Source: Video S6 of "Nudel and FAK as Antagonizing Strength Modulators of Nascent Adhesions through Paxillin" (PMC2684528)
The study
The authors use cultured human epithelial ECV304 cells, which are able to migrate on the dish, to study how the proteins Nudel, paxillin and focal adhesion kinase (FAK) act in cell adhesion and migration. They overexpress FAK or altered forms of it and follow the live cells by time-lapse microscopy.

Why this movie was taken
It follows cells transfected with GFP-FRNK. FRNK is a naturally occurring short form of FAK that has the C-terminal focal-adhesion-targeting domain but no kinase domain, and it acts as a dominant negative on the kinase activity of the cell's own FAK. The first frame is the GFP fluorescence image (grey) and shows which cells express GFP-FRNK; here the bright cell is left of centre. The later frames appear to be transmitted-light images of the same single field, where cells without clear GFP signal can serve as untransfected neighbours. Images are 2 min apart, for 544 min, with the time printed in the frames. Scale bar 30 µm.

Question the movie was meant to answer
How do the shape, edge activity and movement of a GFP-FRNK-expressing cell compare with those of surrounding untransfected cells over time?

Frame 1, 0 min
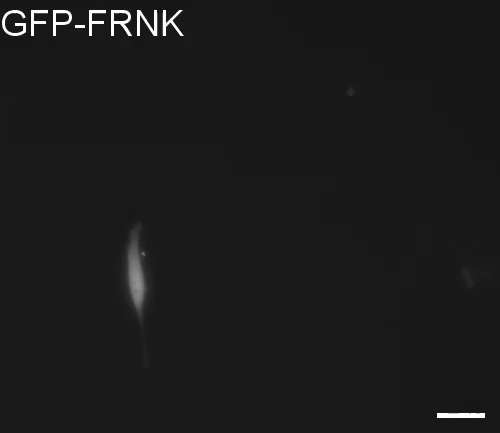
A migrating ECV304 cell normally pushes out a lamellipodium by actin polymerisation, anchors it through integrin adhesions, and releases its rear by taking older adhesions apart. In other cells, FAK recruited to these sites through its C-terminal targeting domain, which binds paxillin, autophosphorylates, engages Src, and promotes adhesion turnover and Rac-driven protrusion. FRNK keeps the targeting domain but has no kinase, so it should occupy adhesions in place of the cell's own FAK and damp that signalling. The movie asks what this does to edge activity and locomotion, with unlabelled neighbours as internal controls.

At the start, one cell strongly expresses GFP-FRNK. It is a narrow spindle, about 10 µm wide and roughly 90 µm long including a thin process drawn out from one end, and it shows no broad, fan-like lamella. GFP fills the body without resolvable adhesion spots, probably because abundant soluble protein in a thick cell masks any adhesion-bound pool at this resolution. Two much fainter signals lie elsewhere: a streak about 15 µm long but only a few micrometres wide near the far edge of the field, and a compact spot. Neither outlines a cell, so each could be debris or autofluorescence, although weak expression cannot be excluded.

The spindle shape fits poor protrusion or a tail that fails to release, but a single image cannot separate these, nor show movement. Untransfected cells are invisible here.

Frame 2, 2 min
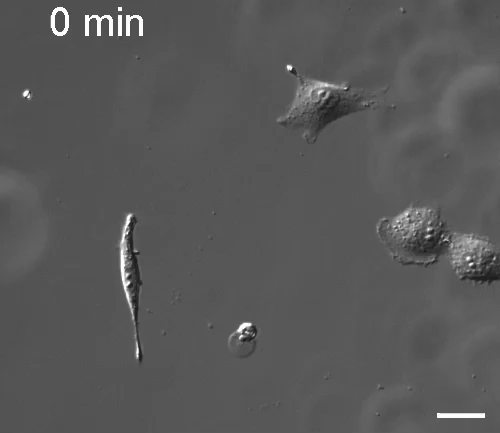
The clock printed here reads 0 min, so this image shows no elapsed behaviour. It adds the neighbours, and they differ in how they spread. The GFP-FRNK cell is a thick, narrow spindle whose tail ends in a slightly swollen, probably adherent tip. It has only short stubs on its flanks, one matching the bright GFP spot seen beside it, and no flat lamella. One neighbour is spread into a polygon with several corners and a tapering extension, while another, domed in the middle, carries a thin rim with a raised, ruffle-like edge, the kind of margin Rac-driven actin assembly makes.

This contrast fits FRNK limiting protrusion, but spindle shapes can also arise without it. The faint GFP streak falls on the edge-most cell of the touching pair but covers only a strip of it, so that cell is a doubtful control. The faint compact GFP spot lies near a small granule stuck to the polygonal cell's margin, whose body is dark, so that signal is probably debris. The polygonal cell is thus a usable control, and the pair's inner member, with no GFP signal, is the better one. The small granular cell with a clear balloon of membrane is probably dying and should be excluded.

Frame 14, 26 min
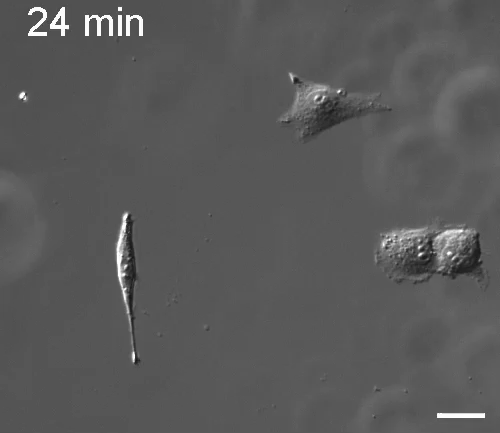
The untransfected neighbours remodel and move while the GFP-FRNK cell nearly holds its place. The better control of the touching pair shifts its nucleus about 14 µm: the margin opposite its ruffled lamella pulls in and straightens by 8 min, leaving fine fibres, while the lamella advances. Rear release is thus coupled to protrusion, presumably actomyosin pulling against weakening adhesions. Its partner, the doubtful control, moves in behind it, turning their narrow contact into a broad one and leaving a trailing tag. The polygonal cell stays put, but its lower corner flattens into a wider edge, so active margins need not mean travel.

The GFP-FRNK cell keeps both ends nearly fixed. It puts out fine lateral spikes on both flanks, one lasting from about 8 to 18 min and all gone by 24, so actin still assembles but no lamella forms. Its tail thins slightly and stays attached, which fits poor protrusion plus poor release, though 24 min is short. The granular cell was not attached: it has drifted about 50 µm by 2 min and is gone by 4.

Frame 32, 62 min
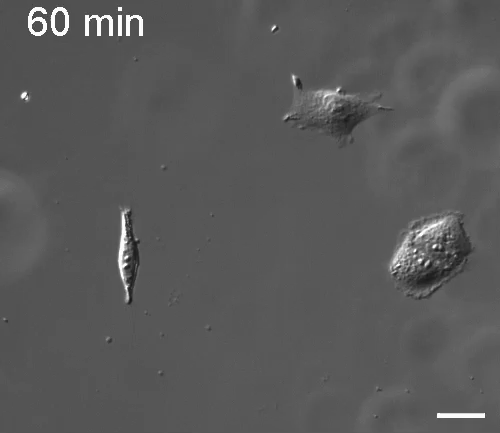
The GFP-FRNK cell lets go of its tail, and its body slides forward while its front barely extends. The tip holds fast until 44 min, then recoils about 25 µm by 48 min and another 10 µm or so by 52-54, shortening the cell from about 94 to 60 µm and leaving a faint retraction fibre. The nucleus, which had drifted about 5 µm toward the tail, moves about 12 µm toward the opposite end between 44 and 60 min. Such a jump suggests adhesions failing under stored tension rather than gradual disassembly, though the tip's adhesions are not visible, and the body is probably drawn up by the same contraction. The front gains only a small frayed edge and 2–3 µm, so release can relocate this cell's contents, but without a lamella to extend its reach.

The touching pair pivots and packs into one oval with a shared ruffled rim, their boundary blurring, probably by overlap or tight apposition; fusion cannot be excluded. The two nuclei rotate about each other, so the doubtful control, formerly at the field edge, comes to lie above the better control. The better control's outer margin narrows and withdraws, so the pair travels little overall. The polygonal cell replaces its lower corner with a ruffled lobe farther along and shifts its body that way.

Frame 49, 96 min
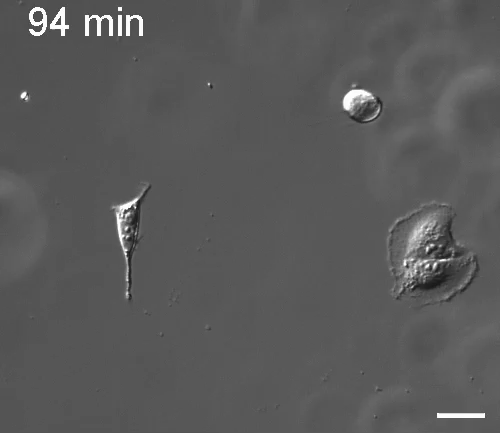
The GFP-FRNK cell goes on advancing its body, but through a narrow process rather than a lamella. A thin spike appears obliquely at its front by 72 min and thickens into a stalk about 20 µm beyond the old front; the nucleus shifts roughly 18 µm toward it while the tail tip barely moves, so the rear stretches into a thin tether about 30 µm long. The front adhesions evidently bear load, and the anchored tail recreates the earlier state, with slow release acting as a second limit.

The paired cells' boundary becomes distinct again, with a nucleus on each side, so they had not fused. They spread broad ruffled lamellae on opposite flanks: after the pivot, the doubtful control's faces the GFP-FRNK cell and the better control's faces the field edge. Rac activity is probably favoured away from the contact, which yields spreading with little net travel.

The polygonal cell thickens by 88 min and is a smooth sphere by 94, leaving retraction fibres. This is probably mitotic rounding, driven by cortical tension and adhesion disassembly; detachment or death remains possible until it divides.

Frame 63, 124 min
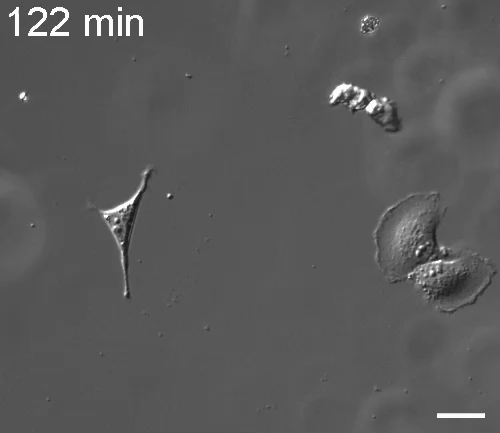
The untransfected polygonal cell divides, settling the earlier question about its rounding. It stays spherical through 112 min, is pinched into two lobes by 118, and by 122 forms a chain about 48 µm long with blebs on both halves. This fits cytokinesis, with the contractile ring constricting the middle while cortical pressure blebs the poles; abscission cannot be judged, and respreading would confirm viable daughters.

The GFP-FRNK cell becomes three-pointed. A thin process grows from its other front corner to about 15 µm by 108 min, then fades toward a fine fibre, while the oblique stalk lengthens about 10 µm. The tail tip stays fixed and the edges between points curve inward, suggesting contractile tension between anchored ends. Protrusion therefore occurs, but only at narrow points.

The paired cells now begin to part. Each broad lamella advances roughly 8–10 µm in opposite directions, and their contact narrows as a notch opens, consistent with contact inhibition of locomotion.

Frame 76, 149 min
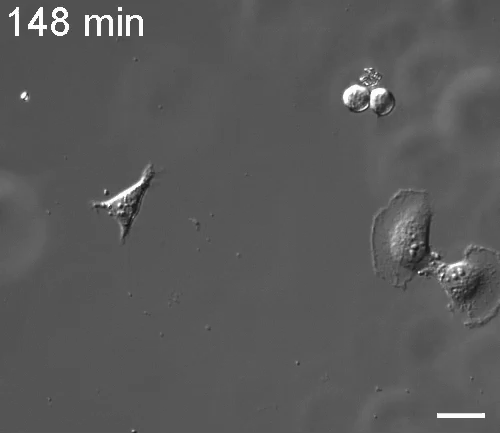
The GFP-FRNK cell completes a second cycle of stretch and delayed rear release. Its tail tip holds through 136 min, more than 80 min after the first recoil ended, then snaps in roughly 37 µm by 138. This speed again suggests a tethered rear failing under tension. The nucleus shifts about 9–10 µm toward the other two points, while the oblique stalk's tip hardly advances; the side process persists and thickens slightly. Since the first release the nucleus has moved about 45 µm, more than either paired cell in the same time, so FRNK has not abolished movement: stretch and recoil can carry the body. The cell becomes a compact triangle, and release still does not trigger a lamella.

The paired cells separate except for ragged strands at their former contact. The better control moves farther, its nucleus shifting about 14 µm toward the field edge behind a broad lamella. The doubtful control's nucleus moves only about 4 µm, yet it keeps a broad lamella, so any weak FRNK expression there does not prevent one.

The dividing cell's blebbing subsides in one daughter by 126–130 min and in both by 134, probably as the cortex stabilises after cytokinesis. Both remain smooth, touching spheres that have not respread, leaving abscission and viability open.

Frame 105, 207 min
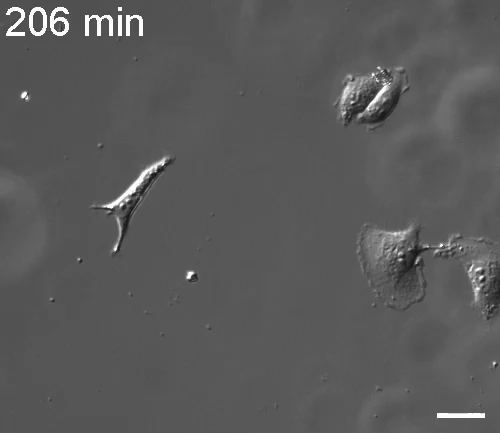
The GFP-FRNK cell elongates without travelling. One pointed end creeps out about 14 µm over most of the hour and fills into a thick arm, while the opposite corner stays put until about 186 min, then extends roughly 7 µm by 198. The side process stays anchored and the nucleus shifts only a few micrometres. With competing ends pulling on the body, no single front wins. Actin assembly and adhesion clearly still work; broad, polarised protrusion is missing.

The doubtful control steers. Its lamella pulls back about 20 µm on one flank after 178 min, leaving retraction fibres, and spreads about 13 µm on the opposite flank, as its nucleus moves about 9 µm. The better control moves its nucleus about 17 µm to the field edge, stretching their ragged contact into a thin tether.

The daughters press together by 168 min, then flatten with ruffled margins, one faster. Respreading shows both are viable, although abscission remains unseen.

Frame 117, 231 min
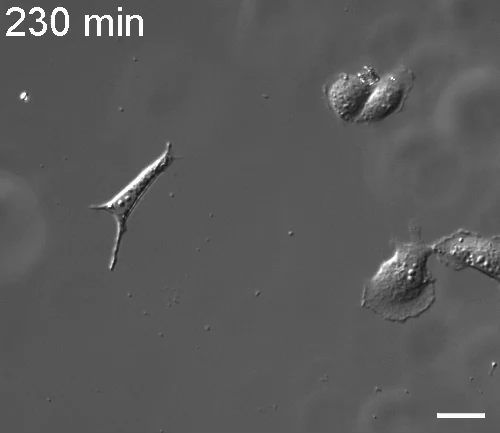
The GFP-FRNK cell stretches further in place, with both ends growing only as narrow processes. A fine filament appears beyond the lower tip by 210-214 min, fills in by 218 and then holds, adding about 11 µm, while that arm thins behind it. At the opposite end a hooked spike emerges at 226 and reaches about 10 µm by 230, angled away from the old tip, which leaves a fine fibre. The tip-to-tip span grows from about 67 to 86 µm, but the side process stays anchored and the nucleus barely moves, so actin assembly again fails to become net travel.

The doubtful control moves about 11 µm: its upper flank pulls in roughly 30 µm, leaving fibres and a thin stalk, as the opposite lamella advances about 7 µm. The better control turns, withdrawing its lower end and spreading a ruffled lamella back along their shortening tether. Contact inhibition thus explains their separation only partly.

The touching daughters widen modestly.

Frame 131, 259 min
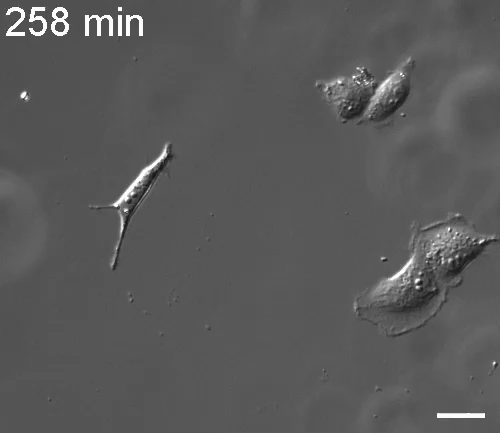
The better control crawls back to the doubtful control while the GFP-FRNK cell stays pinned by its three points. The returning cell shifts its nucleus about 18 µm, spreads a ruffled lamella over ground its neighbour vacated, and draws in its rear to a pointed tail. Their tether becomes a broad contact from about 240 min, so contact does not reliably repel these cells; the tether may have guided the return. The doubtful control still advances its opposite lamella about 9 µm and its nucleus about 8 µm, its free flank straightening as if under tension.

The GFP-FRNK cell moves none of its tips by more than about 1 µm. The hooked spike thickens into a blunt end, while the side process thins to a fibre as its base withdraws about 4 µm toward the body. Cytoplasm is thus drawn from one point while its anchor holds, consistent with slow adhesion release.

The daughters remain touching but extend pointed margins in opposite directions, about 5 µm each.

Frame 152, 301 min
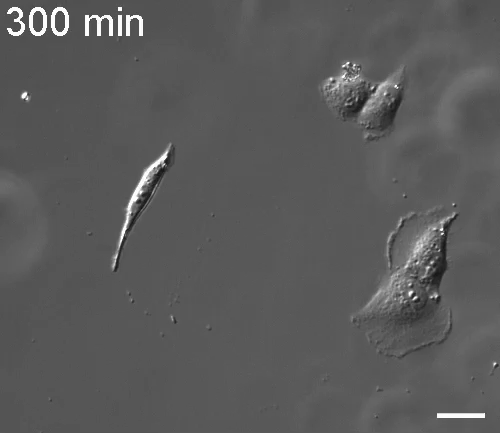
The GFP-FRNK cell loses its third anchor and still goes nowhere. Its thin side process, about 18–20 µm long and attached since about 108 min, is still there at 292 min and gone by 294, probably recoiled into the body after its adhesion failed under tension. The flank it had held outward shifts about 6 µm toward the line between the remaining tips, which move less than about 2 µm. The result is a bipolar spindle again: another delayed, abrupt release, with no lamella to exploit it.

The doubtful control advances its lower lamella about 13 µm and its nucleus about 8 µm. The untransfected better control draws in its tail within 8 min, widens its lamella along the side facing the GFP-FRNK cell, and shifts its nucleus about 15 µm behind it. Its rear flank straightens by 294 min, so withdrawal here accompanies protrusion.

The daughters stay together; one extends a ruffled margin about 10 µm, moving its body that way as its opposite point withdraws.

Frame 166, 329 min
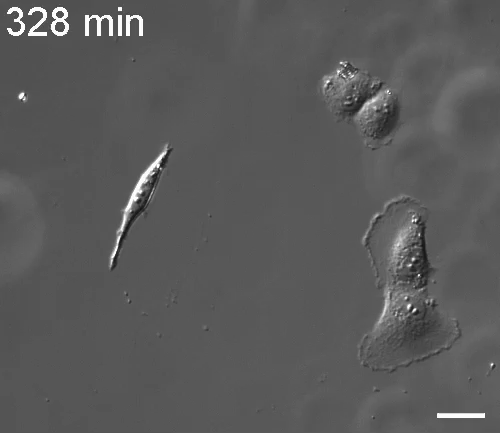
The GFP-FRNK cell stays a pinned, narrow spindle while both cells of the pair polarise away from each other. Neither of its tips shifts more than about 2 µm, and tiny flank spikes come and go without widening into a lamella. Losing its third anchor thus did not free it: two adhered ends still oppose each other, and neither builds a broad front.

The doubtful control's pointed side corner holds until 310 min, gives way by 312–314 and is replaced by rounded lamella, probably as a local adhesion releases. Its free flank then curves inward under apparent tension as the lower margin advances about 9 µm and the nucleus about 7 µm. The better control blunts its tail and spreads its lamella about 13 µm toward the GFP-FRNK cell, its nucleus following about 10 µm. Their contact narrows to a waist, consistent with protrusion again favoured away from it, though they stay joined.

One daughter withdraws its upper point by 318 min and advances its ruffled opposite margin about 5 µm, release and protrusion acting together.

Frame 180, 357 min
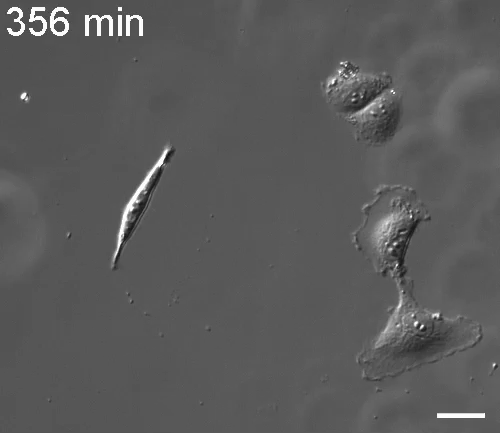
The pair pulls apart again, each cell led by a broad lamella, while the GFP-FRNK cell only redistributes its contents between fixed ends. The pair's contact narrows from about 28 µm to a neck roughly 6 µm wide, fastest after 342 min. The doubtful control spreads sideways about 12 µm and its nucleus moves about 11 µm; the untransfected better control moves its nucleus about 15 µm, and its rear flank bows inward by 352 min, probably as adhesions there release under actomyosin tension. Repeated meeting and parting suggests contact biases protrusion without fixing the outcome.

The GFP-FRNK cell keeps both tips within about 2 µm, but its thick body slides roughly 7 µm toward the lower one, filling that arm and thinning the other. Contractility therefore probably still moves cytoplasm, yet without a lamella or tip release this yields no locomotion. Its flank stubs remain transient.

The daughters flatten against each other along a longer, straighter contact, as one withdraws its lower ruffle.

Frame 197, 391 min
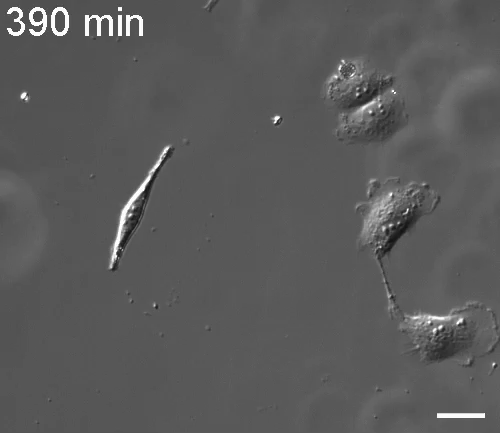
The doubtful control shows how rear release pays off when a lamella is already leading. Its two-ended lamella becomes one-sided: one lobe narrows to a pointed tail by about 374 min, holds at 378, then recoils nearly 30 µm by 384, leaving fine fibres. The opposite lamella advances about 10 µm over the interval and the nucleus about 12 µm. Because this cell has no more than a faint GFP streak, snap-like recoil probably does not need strong FRNK expression. Its hold is minutes rather than about 80, but a control-vector cell filmed separately in the same study keeps a tail tip nearly still for about 90 min while crawling behind a lamella. The broad front that uses the release is therefore the firmer difference.

The untransfected better control withdraws much of its lamella facing the GFP-FRNK cell, redirects protrusion to another corner, and moves its nucleus about 13 µm, drawing the shared neck into a tether about 40 µm long.

The GFP-FRNK cell keeps both tips fixed while its body slides another 4 µm or so toward the lower one, again moving cytoplasm without travelling.

One daughter spreads sideways, by about 10 µm on one flank, while keeping its contact with its sister.

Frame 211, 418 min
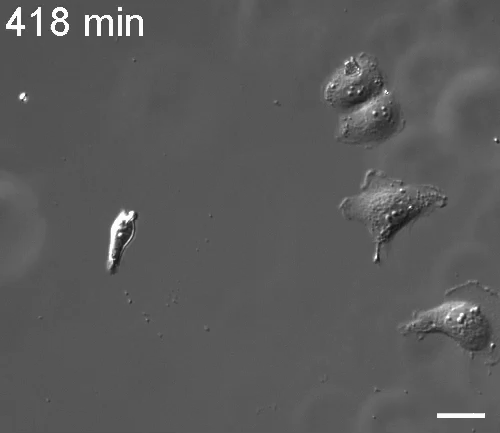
The GFP-FRNK cell fails at one of its two opposing anchors and collapses onto the other. Its upper tip, essentially fixed since the hooked spike formed around 230 min, still holds at 410. It slips about 8 µm by 414, leaving a fine fibre, then recoils roughly 30 µm by 416 and a little more by 418, shortening the cell from about 85 to 40 µm. The freed end is crumpled and thick, suggesting excess surface folded as stored contractile tension discharged. The nucleus is carried about 13 µm back toward the lower tip, undoing part of the earlier advance. The lower tip stays within about 2 µm and grows no lamella, so this abrupt end release, after the longest hold, yields shortening rather than a migrating front.

The pair breaks its tether between 410 and 412 min. The untransfected better control keeps a short knobbed stub and extends its left corner about 10 µm. The doubtful control moves its nucleus about 16 µm behind its lamella, stretching a tapered tail whose tip barely moves, so slow rear release also occurs without strong FRNK expression.

The daughters remain touching, one becoming more domed.

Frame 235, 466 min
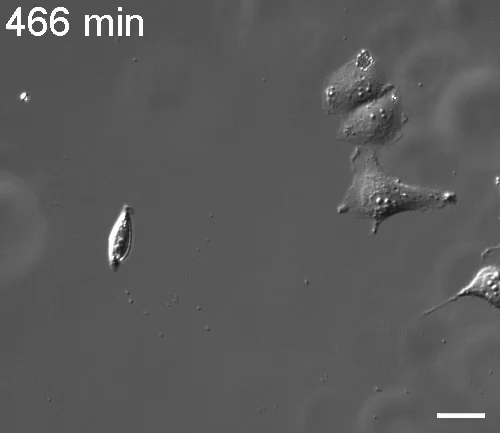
The GFP-FRNK cell re-forms a spindle after its collapse but does not use the lost anchor to move. The crumpled end smooths by 426 min, probably as folded surface is taken up, and draws out only about 3–4 µm into a small pointed tip; the lower tip stays within about 2 µm, so the cell remains roughly 41 µm long, without a lamella, for 48 min.

The doubtful control meanwhile carries its nucleus about 26 µm, its body passing partly out of view behind its lamella. Its frayed tail resolves into one thin tether, slipping about 9 µm between 434 and 442 min, then creeping. A lagging rear therefore slows this cell little, which again makes weak protrusion the FRNK cell's main limit.

The untransfected better control turns toward the daughters: its upper lobe extends about 15 µm and meets, or nearly meets, the lower one by 458–466 min. Its nucleus follows about 10 µm, and its knobbed stub holds until 446 min, then recoils by 450. The daughters stay joined, the upper one flattening.

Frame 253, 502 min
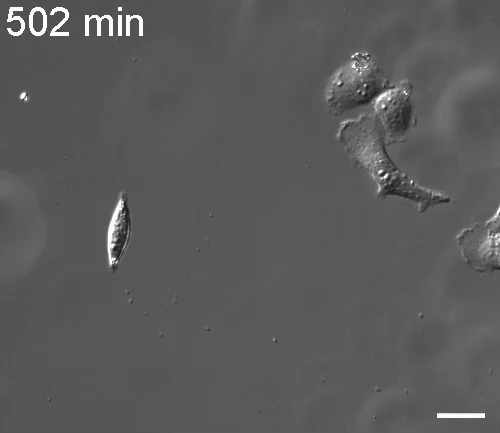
The GFP-FRNK cell probes again with a narrow spike. It appears at the upper tip by 478 min and fills into a tapered arm, adding about 8 µm and lengthening the cell to about 49 µm. The lower tip stays within about 2 µm, so this is elongation without travel or a lamella.

The untransfected better control turns a lobe into a crawling front. The lobe widens into a ruffled lamella and advances about 20 µm, mostly after 484 min, while the lower-left margin releases after 490 min and the nucleus follows about 16 µm. Its right tail barely moves.

The daughter it meets withdraws the touched end about 22 µm after 484 min and ruffles on the far side, narrowing its contact with its sister. This fits contact inhibition, but is one-sided: the arriving lamella occupies the vacated ground.

The doubtful control's tether holds at 468 min and snaps in more than 20 µm by 470, leaving fibres that fade by about 480. The cell, never fully out of view, then spreads a lamella about 14 µm back into the field, apparently repolarising, as what is probably another cell appears beside it at the edge.

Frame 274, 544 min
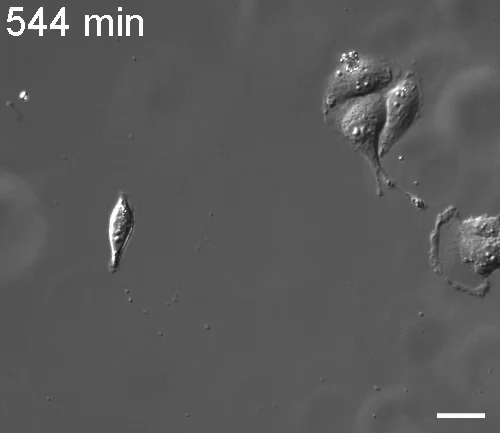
The GFP-FRNK cell ends as a bipolar spindle whose cytoplasm moves but whose anchors do not. Both tips stay within about 1 µm, fine flank spikes seen at 516 min vanish by 522, and the thick body shifts about 5 µm upward, leaving a narrow lower neck.

The untransfected better control cashes in its lamella. Its tail holds at 510 min, recoils about 17 µm by 516, then thins to a knobbed tether as its nucleus travels roughly 34 µm. A cell with no GFP signal thus also releases its rear by recoil, but here the release feeds a broad front. It packs between the daughters; the one that had withdrawn elongates back along it by about 10 µm, so the earlier retreat was not lasting repulsion. The doubtful control re-enters, probably touching another cell at the field edge, behind a broad ruffled lamella that advances about 16 µm.

Over nine hours, the contrast fits FRNK restricting broad protrusion most, with slow release secondary. FAK activity was not measured, and one FRNK cell cannot establish causation.

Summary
An ECV304 cell crawls by coupling actin-driven protrusion to integrin adhesion, contraction and rear release. FRNK should displace endogenous FAK from adhesions and weaken the signalling that links these steps. The strongly GFP-FRNK-positive cell stayed narrow, extended spikes and stalks, and never built a broad lamella. It was not immobile: its nucleus advanced about 45 µm between 44 and 148 min, helped by abrupt tail releases at 44–54 and 136–138 min. It then stretched between competing anchors, lost its side process at 292–294 min, and collapsed onto its lower tip when the upper anchor failed at 410–418 min, which undid part of the advance. It ended as a short spindle roughly 30–35 µm from its start.

Neighbours spread ruffled lamellae, withdrew their rears and repeatedly changed direction. One pair touched at the start, pivoted so that its members exchanged places, drew apart to a tether after about 149 min, rejoined by 259 min and broke a second tether at 410–412 min. Another cell rounded by 94 min, divided by about 122 min, and its daughters respread. The pair member without GFP signal later packed between those daughters.

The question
The GFP-FRNK cell is narrower and protrudes only at points throughout, but it moves less only later. Up to 148 min its nucleus covers more ground than either paired neighbour's. From 148 to 418 min it is displaced about 7 µm, while both paired cells are displaced about 50 µm behind lamellae; by 544 min the unlabelled one has joined the daughters. A control-vector transfectant filmed separately in the study keeps broad lamellae and travels about 240 µm in under eight hours. It also trails long tails, one held for about 90 min, and the neighbours show slow tails and recoil too, so lost broad protrusion is the firmer difference. The movie answers the descriptive question clearly for this cell, but the cause only partly. It follows one strong expresser without measuring FAK activity; one neighbour carries a faint GFP streak, and GFP was imaged only at the start. A cell expressing another altered FAK, GFP-FAKOpn, in a companion movie is also narrow and pointed, so this shape is not specific to FRNK. Fibroblasts lacking Rac likewise make filopodia without lamellipodia (PMC3817791), but Rac was not examined here.

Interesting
1. The GFP-FRNK cell's lower tip stays within a few micrometres from about 218 to 544 min, while its upper anchor holds until about 410 min and then recoils. FRNK stabilises adhesions in genotoxically stressed cells (PMC10082854), so adhesions that turn over slowly may fail here only under accumulated tension. The holding is clear, the mechanism uncertain, and a control cell's long-held tail warns that holding alone is not diagnostic. Paxillin imaging with photobleaching and traction force microscopy, with and without FRNK, would test it.

2. The GFP-FRNK cell's thick body slides toward its lower tip at 329–391 min and upward by 544 min, with both tips fixed. Contractility may still move cytoplasm without a polarised front. The sliding is clear; its motor is a guess. Myosin inhibition with nuclear and myosin reporters would test it.

3. The paired neighbours separate, then the one without GFP signal returns along their tether by 259 min. Tethers or retraction fibres may guide cells, overriding contact inhibition. Confidence is low, because chance turning could explain one return. Tracking many pairs after laser-cutting tethers, with sham cuts, would test it.

